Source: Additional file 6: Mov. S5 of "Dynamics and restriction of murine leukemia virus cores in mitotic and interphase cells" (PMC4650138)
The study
The authors film fluorescently labelled murine leukemia virus (MLV) particles in living cells, in interphase or arrested in mitosis, to study the early steps of infection.

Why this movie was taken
It is part of the work on virus entry in interphase cells. Unsynchronized U/R cells (human U2OS osteosarcoma cells expressing the MLV receptor) were infected with double-labelled virions. At 1 h postinfection, Alexa 546-transferrin and Hoechst 33342 were added, and interphase cells were imaged live by spinning-disc confocal. Green: viral cores (GFP-p12). Red: DiD, a lipid dye marking the viral membrane; not every virion carries detectable DiD. Blue: transferrin, which cells take up by clathrin-mediated endocytosis and which marks early and recycling endosomes. Pixels with all three signals look white; Hoechst (nuclei) is also white in the companion figure. Single panel, a magnified inset of a larger field. 0.13 frames per second; the printed clock (read as min:s) runs from 00:00 to 01:46. No scale is stated; the white line near the bottom is unexplained.

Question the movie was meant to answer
Where are the labelled virus particles relative to the transferrin signal, and how does this relation behave over time?

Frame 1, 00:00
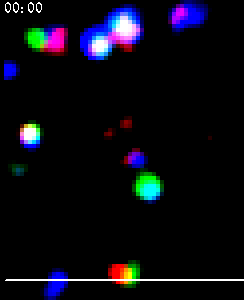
In these interphase U2OS-derived cells, two kinds of cargo are being taken up: transferrin, carried by its receptor through clathrin-coated pits into early and recycling endosomes, and MLV particles bound to their own receptor. They need not enter by the same door. In other work ecotropic MLV enters vesicles that do not colocalize with clathrin, and its dynamin requirement differs between cell lines (PMC3523128), so overlap with transferrin reports a shared endosome and not a shared coated pit. Fusion of the envelope with a host membrane frees the core; in work on HIV-1, when that membrane is an endosome's, the dye spreads in it and stays punctate (PMC10510587). The core must then reach the chromatin, which for MLV requires mitosis. The movie asks whether particles sit in transferrin-positive endosomes and stay with them.

About an hour into infection, the particles are in mixed states. Two neighbouring cores and a third, separate one overlap both DiD and transferrin, as expected for virions inside endosomes. A core in the middle overlaps transferrin without detectable DiD; it may have lost its envelope or never been visibly labelled. Beside it, a transferrin compartment carries weak DiD but no evident core. Another core abuts a DiD- and transferrin-positive spot, and one particle has core and DiD without transferrin. Some endosomes carry only transferrin. These offsets could reflect separation or movement between channel exposures, and overlap at this resolution cannot prove enclosure, so shared movement will be the better test.

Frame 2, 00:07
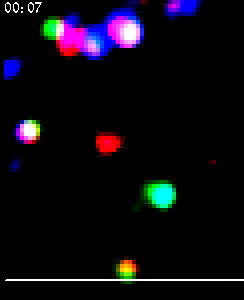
Endosomes are moving within seconds, and some carry viral signal with them, the first support for real association rather than chance overlap. The DiD-negative core and its transferrin have shifted together, away from the middle, and still overlap. The core abutting a DiD- and transferrin-positive spot has moved with that spot toward the two neighbouring particles, so the three now form a near-continuous cluster. This could be endosomes meeting, possibly along microtubules, but contact at this resolution is not fusion. The separate triple-labelled particle has barely moved, perhaps because its endosome is tethered or between runs.

In the transferrin-free particle, DiD lay beside the core and now largely overlaps it. The earlier gap therefore was not lasting envelope loss; rotation or motion between channel exposures could explain it. The transferrin compartment with weak DiD is gone from beside the central core, and a brighter DiD spot without core or clear transferrin lies nearby. Whether they are the same object is unclear, since either could have changed focal plane.

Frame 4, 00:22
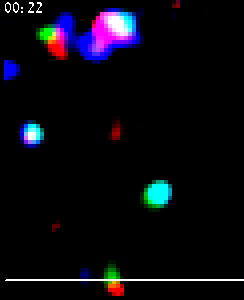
Transferrin endosomes keep jostling and exchanging neighbours, while the cores associated with them mostly stay with them. The cluster at the top has loosened: its outer core and adjoining DiD have drawn away from the two neighbouring particles, but weaker transferrin signal still bridges the gap. Their endosomes may be touching, tethered or simply unresolved from each other, so the contact has neither clearly ended nor become fusion. Beside the outer core, transferrin lies mostly to one side of the DiD, suggesting separate, touching structures. The two neighbours remain joined by transferrin signal; the core signal of one brightened and then faded, more likely a focus change than core loss.

The DiD-negative core wobbles but keeps its transferrin, strengthening the case that it is held in or on an endosome. The separate triple-labelled particle also keeps both, though its DiD is weaker; focus or envelope loss could explain this. In the transferrin-free particle, DiD switches from one side of the core to the other while staying adjacent, consistent with a tumbling, linked pair or motion between channel exposures, and not with steady separation.

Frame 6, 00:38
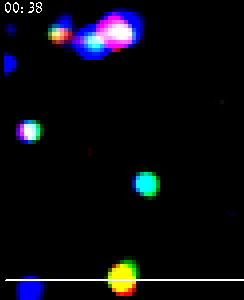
The virus-endosome pairings hold through this interval, and signals that seemed to be fading come back. In the two joined neighbours, the core that had dimmed is bright again within its transferrin compartment, so it had probably moved out of focus. The separate triple-labelled particle again shows clear DiD with its core and transferrin, which argues against envelope loss there. The outer core of the cluster, now dimmer, again largely overlaps its DiD, with transferrin touching alongside.

The transferrin-free particle changes most. Its core signal more than triples in area by 00:30 and stays large, and its DiD grows too. Coming into focus would raise both, but the core is now larger than any other single core here, so a cluster of virions, or a second particle joining, is also possible. A transferrin endosome seen near it at the start comes and goes without joining it, so this particle may lie outside the transferrin pathway, perhaps still at the cell surface.

The DiD-negative core and its transferrin travel a short distance together, but transferrin switches from one side of the core to the other. A core shifting within or on a moving endosome could do this, as could motion between channel exposures; either way, the two do not part.

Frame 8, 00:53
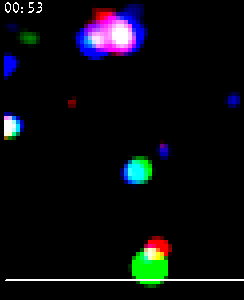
The transferrin-free particle gains transferrin and begins to travel, the main change in this interval. At 00:45 a small transferrin spot lies where its core and DiD overlap, while the earlier neighbouring endosome is still separate at the field's edge. By 00:53 the particle has moved about one core diameter, and a brighter transferrin spot is still at the junction of core and DiD. This weakens my suggestion that the particle lies outside the transferrin pathway, though passing contact remains possible.

The outer core is the first candidate here for a core leaving its membrane dye. At 00:45 a bright core without DiD lies more than one core diameter from its last position, beside a faint transferrin spot at the edge; the earlier transferrin has faded and the DiD is gone. Simple defocus of the whole particle is unlikely, but the core jumped further than before, so it could also be a different core coming into view. It then dims alone. A DiD spot appears beyond the two neighbours, and by 00:53 DiD abuts them; this may be shed envelope or an unrelated membrane. Fusion would produce such a split, but so would two objects separating.

The other associations persist. The triple-labelled particle travels to the edge of the field with all three signals, the DiD-negative core moves with its transferrin, and both neighbours overlap DiD.

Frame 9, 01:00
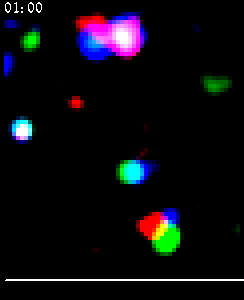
The particle that began without transferrin now has a distinct transferrin compartment against both core and DiD. The whole assembly has moved almost another core diameter, toward the central core. Transferrin in three successive frames and two joint steps make a chance crossing less likely, so my surface suggestion loses more ground. The particle may be engaging an endosome or entering one, but the three signals overlap only at their edges, so enclosure is not shown. At 00:53 DiD and transferrin both lay on the side toward which the core has now travelled. In the authors' companion movie of a double-labelled particle on a microtubule, DiD also leads the core along its path and changes ends when the particle reverses. The side-switching here therefore probably comes largely from movement between channel exposures.

The outer core brightens again without DiD, so its dimming was probably focus, and the absence of dye persists. DiD stays against the two neighbours, one of whose cores has weakened.

The central core keeps its transferrin, which has again switched sides and extends toward where a small endosome lay, perhaps contacting it. The triple-labelled particle moves back inward intact. A dim, unaccompanied core appears elsewhere, probably entering focus.

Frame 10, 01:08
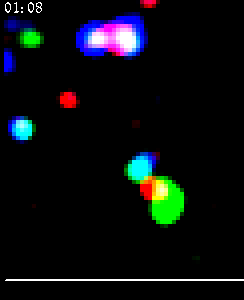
The formerly transferrin-free particle makes another step of about one core diameter, carrying its DiD with it, until the DiD touches the central core. The matched displacement of core and dye argues for one linked unit, such as a virion and membrane on a shared carrier. Its distinct transferrin patch has shrunk to a weaker spot where core and DiD overlap. That could be an endosome closing around part of the particle or one drifting out of focus, so uptake remains unproven. The core signal looks elongated, probably from movement during exposure, though a second core is possible.

The central core shifts only slightly and keeps its transferrin, which still projects past the core on the side away from the arriving particle. Faint DiD touches that side, perhaps belonging to the small endosome seen there before, so that contact may be continuing. In the two neighbours, the weakened core is bright again and both overlap DiD and transferrin, which again favours focus over loss. The outer core still lacks DiD. The triple-labelled particle's DiD weakens, as it has reversibly before, and the dim unaccompanied core has disappeared.

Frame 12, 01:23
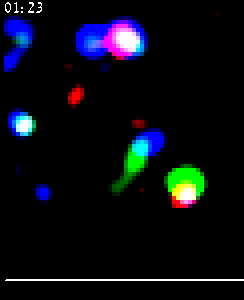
The formerly transferrin-free particle looks increasingly like endosomal cargo. Transferrin is bright and overlaps its core and DiD in both frames of this interval, continuing an association visible in every frame since 00:45, and all three stay together as the particle pulls away from the central core. That shared movement is the best support yet for association with an endosome, although the transferrin covers only the DiD-bearing side of the core, so enclosure is still unproven. The two particles' contact was brief, with no visible exchange of dye. At 01:16 a dim second core lay just behind the large one, and it is gone by 01:23.

The central core stretches into a tapering streak with its transferrin displaced to the opposite end, yet they still overlap. Rapid endosome movement during sequential exposures probably explains this; a tubule pulled from the endosome is a less certain alternative.

The outer core, still without DiD, dims while the transferrin compartment beside it brightens and spreads over it. The compartment changes more than the core moves, so this could be an endosome reaching the core or a chance crossing; it weakens the case for escape into the cytosol only a little. In the two neighbours, one core dims and keeps only a trace of DiD but retains transferrin. The triple-labelled particle regains DiD, again arguing against envelope loss.

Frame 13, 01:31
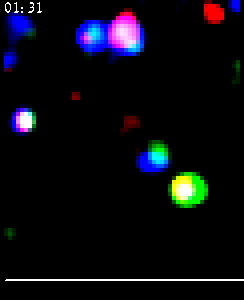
The central carrier has run toward its neighbour, and its DiD-negative core has rounded up again while still overlapping transferrin. Losing the tail within one frame favours rapid motion during exposure over a stable tubule, though a tubule could have retracted. Core and transferrin have swapped ends yet again without parting. A faint DiD spot beside this core stayed behind, so it is probably not linked to it.

The formerly transferrin-free particle again keeps its transferrin, as it has since 00:45. Its transferrin and DiD now lie within the core's outline, where earlier they projected beyond it, strengthening the case for endosomal cargo. The particle has moved little since the last frame, and close alignment of all three signals is what a slow, linked assembly should show.

In the two neighbours, the dimmed core brightens and clearly overlaps a little DiD again, so its weakening was temporary. The triple-labelled particle stays intact. The outer core is nearly invisible at the edge of its dimming transferrin compartment; both may be leaving focus, so its fate stays open. A bright DiD spot without a core appears beside a separate transferrin endosome at the field's edge, origin unknown.

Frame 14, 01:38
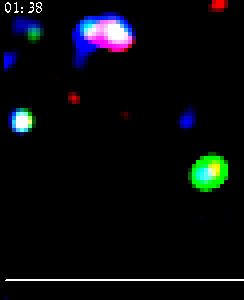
The two mobile carriers can no longer be told apart: where two cores lay side by side, one remains. The formerly transferrin-free particle has moved about two-thirds of a core diameter, still carrying DiD and transferrin. Transferrin lies on the side nearer the central core's last position, with DiD opposite. Its core is slightly oval but no larger than before, and its transferrin compartment is also unchanged in size. Had the central carrier come to lie over it, its larger transferrin compartment should have added to the signal, so that carrier has more likely left focus. A core-free transferrin endosome has appeared nearby; if it came from the central carrier, core and transferrin have parted for the first time, but a new arrival is as likely.

The two neighbours have drawn into one continuous assembly, both overlapping DiD, with a transferrin extension that could be a tubule or an adjoining endosome. The outer core brightens again beside its fading transferrin, still without DiD, so its dimming was not core loss. The triple-labelled particle keeps all three signals.

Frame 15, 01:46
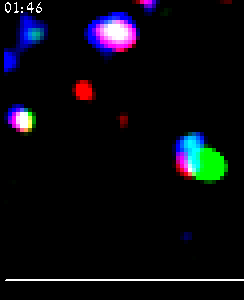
The mobile carriers now form one composite assembly, and a weaker core signal beside the large core suggests that the central core has reappeared. It overlaps transferrin without DiD, as the central core did throughout, and the assembly has gained about as much transferrin as the central carrier had. Its absence at 01:38 was therefore probably a temporary exit from focus and not loss. The core-free endosome seen then is no longer separate; it may be this carrier's transferrin or have joined the contact, but endosome fusion is not shown. DiD has swung to the opposite side of the large core, where it now also overlaps transferrin.

The two neighbours have compacted into one rounded triple-labelled spot without the transferrin extension; one core may be hidden or out of focus, as happened at 00:22. The outer core, still without DiD, lies within brightening transferrin. It has stayed nearly in place since 00:45 while this compartment changed around it, so the overlap leaves both endosomal residence and chance crossing open. The triple-labelled particle keeps all three signals.

Over 106 seconds, most cores stayed with moving transferrin compartments, supporting endosomal association; none was clearly released.

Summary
In these interphase U2OS-derived cells, transferrin and MLV particles occupy some of the same moving endosomes, although other work suggests MLV need not enter through clathrin (PMC3523128). Each virion carries a GFP-p12 core inside an envelope that may hold DiD. Fusion should free the core and leave the dye in the host membrane.

From 00:00, two neighbouring particles and a separate one overlapped DiD and transferrin, and a central core overlapped transferrin without DiD. These pairings largely persisted, and most dimming reversed, so it was probably a focus effect.

By 00:45 the outer core lay more than a core diameter away without its DiD, then stayed nearly still, dimming and brightening beside or within transferrin (01:23–01:46); cytosolic release is not shown, and a different core could have come into view. One DiD-positive particle stayed almost in place without transferrin until 00:38, its core brightening sharply at 00:30. Transferrin appeared in it at 00:45 and remained in every later frame, while it moved about a core diameter per frame from 00:53 to 01:08. It ended against what is probably the central core (01:46). The two neighbours last appeared as one compact spot. Microtubule transport probably drives the longer moves, as in the authors' companion movie, but was not imaged here.

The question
The movie answers this partly. Most tracked cores lie on or partly within transferrin-positive compartments, with or without DiD, and stay associated as these move. The central core (00:00, 00:38, 01:00, 01:31) and the triple-labelled particle show this best. The relation can change: one particle gained transferrin (00:38 versus 00:45, then 01:31), and the outer core lost DiD and later overlapped transferrin (00:38 versus 00:45 and 01:46). At 01:46 the large core touches transferrin only along one side.

Enclosure, fusion and release remain unproven. Spots are barely resolved, channels are probably offset in time, identities are inferred across gaps of about 7.5 seconds, and the high-contrast display hides weak signal, so undetected DiD or transferrin is not proof of absence. No nucleus is visible, so direction relative to it is unknown.

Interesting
1. One particle's long-range movement follows its first visible transferrin: transferrin at 00:45, the first long step by 00:53. It may be a virion, or a small cluster, captured by an endosome and then carried by motors. Confidence is low to moderate: this is one particle, and its transferrin weakened at 01:08. Faster three-dimensional tracking with labelled clathrin, Rab5 and microtubules, with and without nocodazole, would test it.

2. The central core keeps transferrin without detectable DiD. It could be an unlabelled intact virion, or a core that has fused but remains near the endosome. The persistence is fairly certain, its cause is not. A fusion reporter, fusion-defective envelope controls and correlative electron microscopy would separate these.

3. DiD repeatedly changes sides around the same core while staying adjacent. In 10 of the large particle's 13 steps up to 01:38, DiD lay on the side toward which the core moved next. In the companion microtubule movie DiD leads the core in the same way and changes ends on reversal. Delay between exposures therefore probably explains much of the switching, though tumbling beside a dye-bearing membrane could contribute. Simultaneous two-camera imaging and multicolour bead controls would decide.

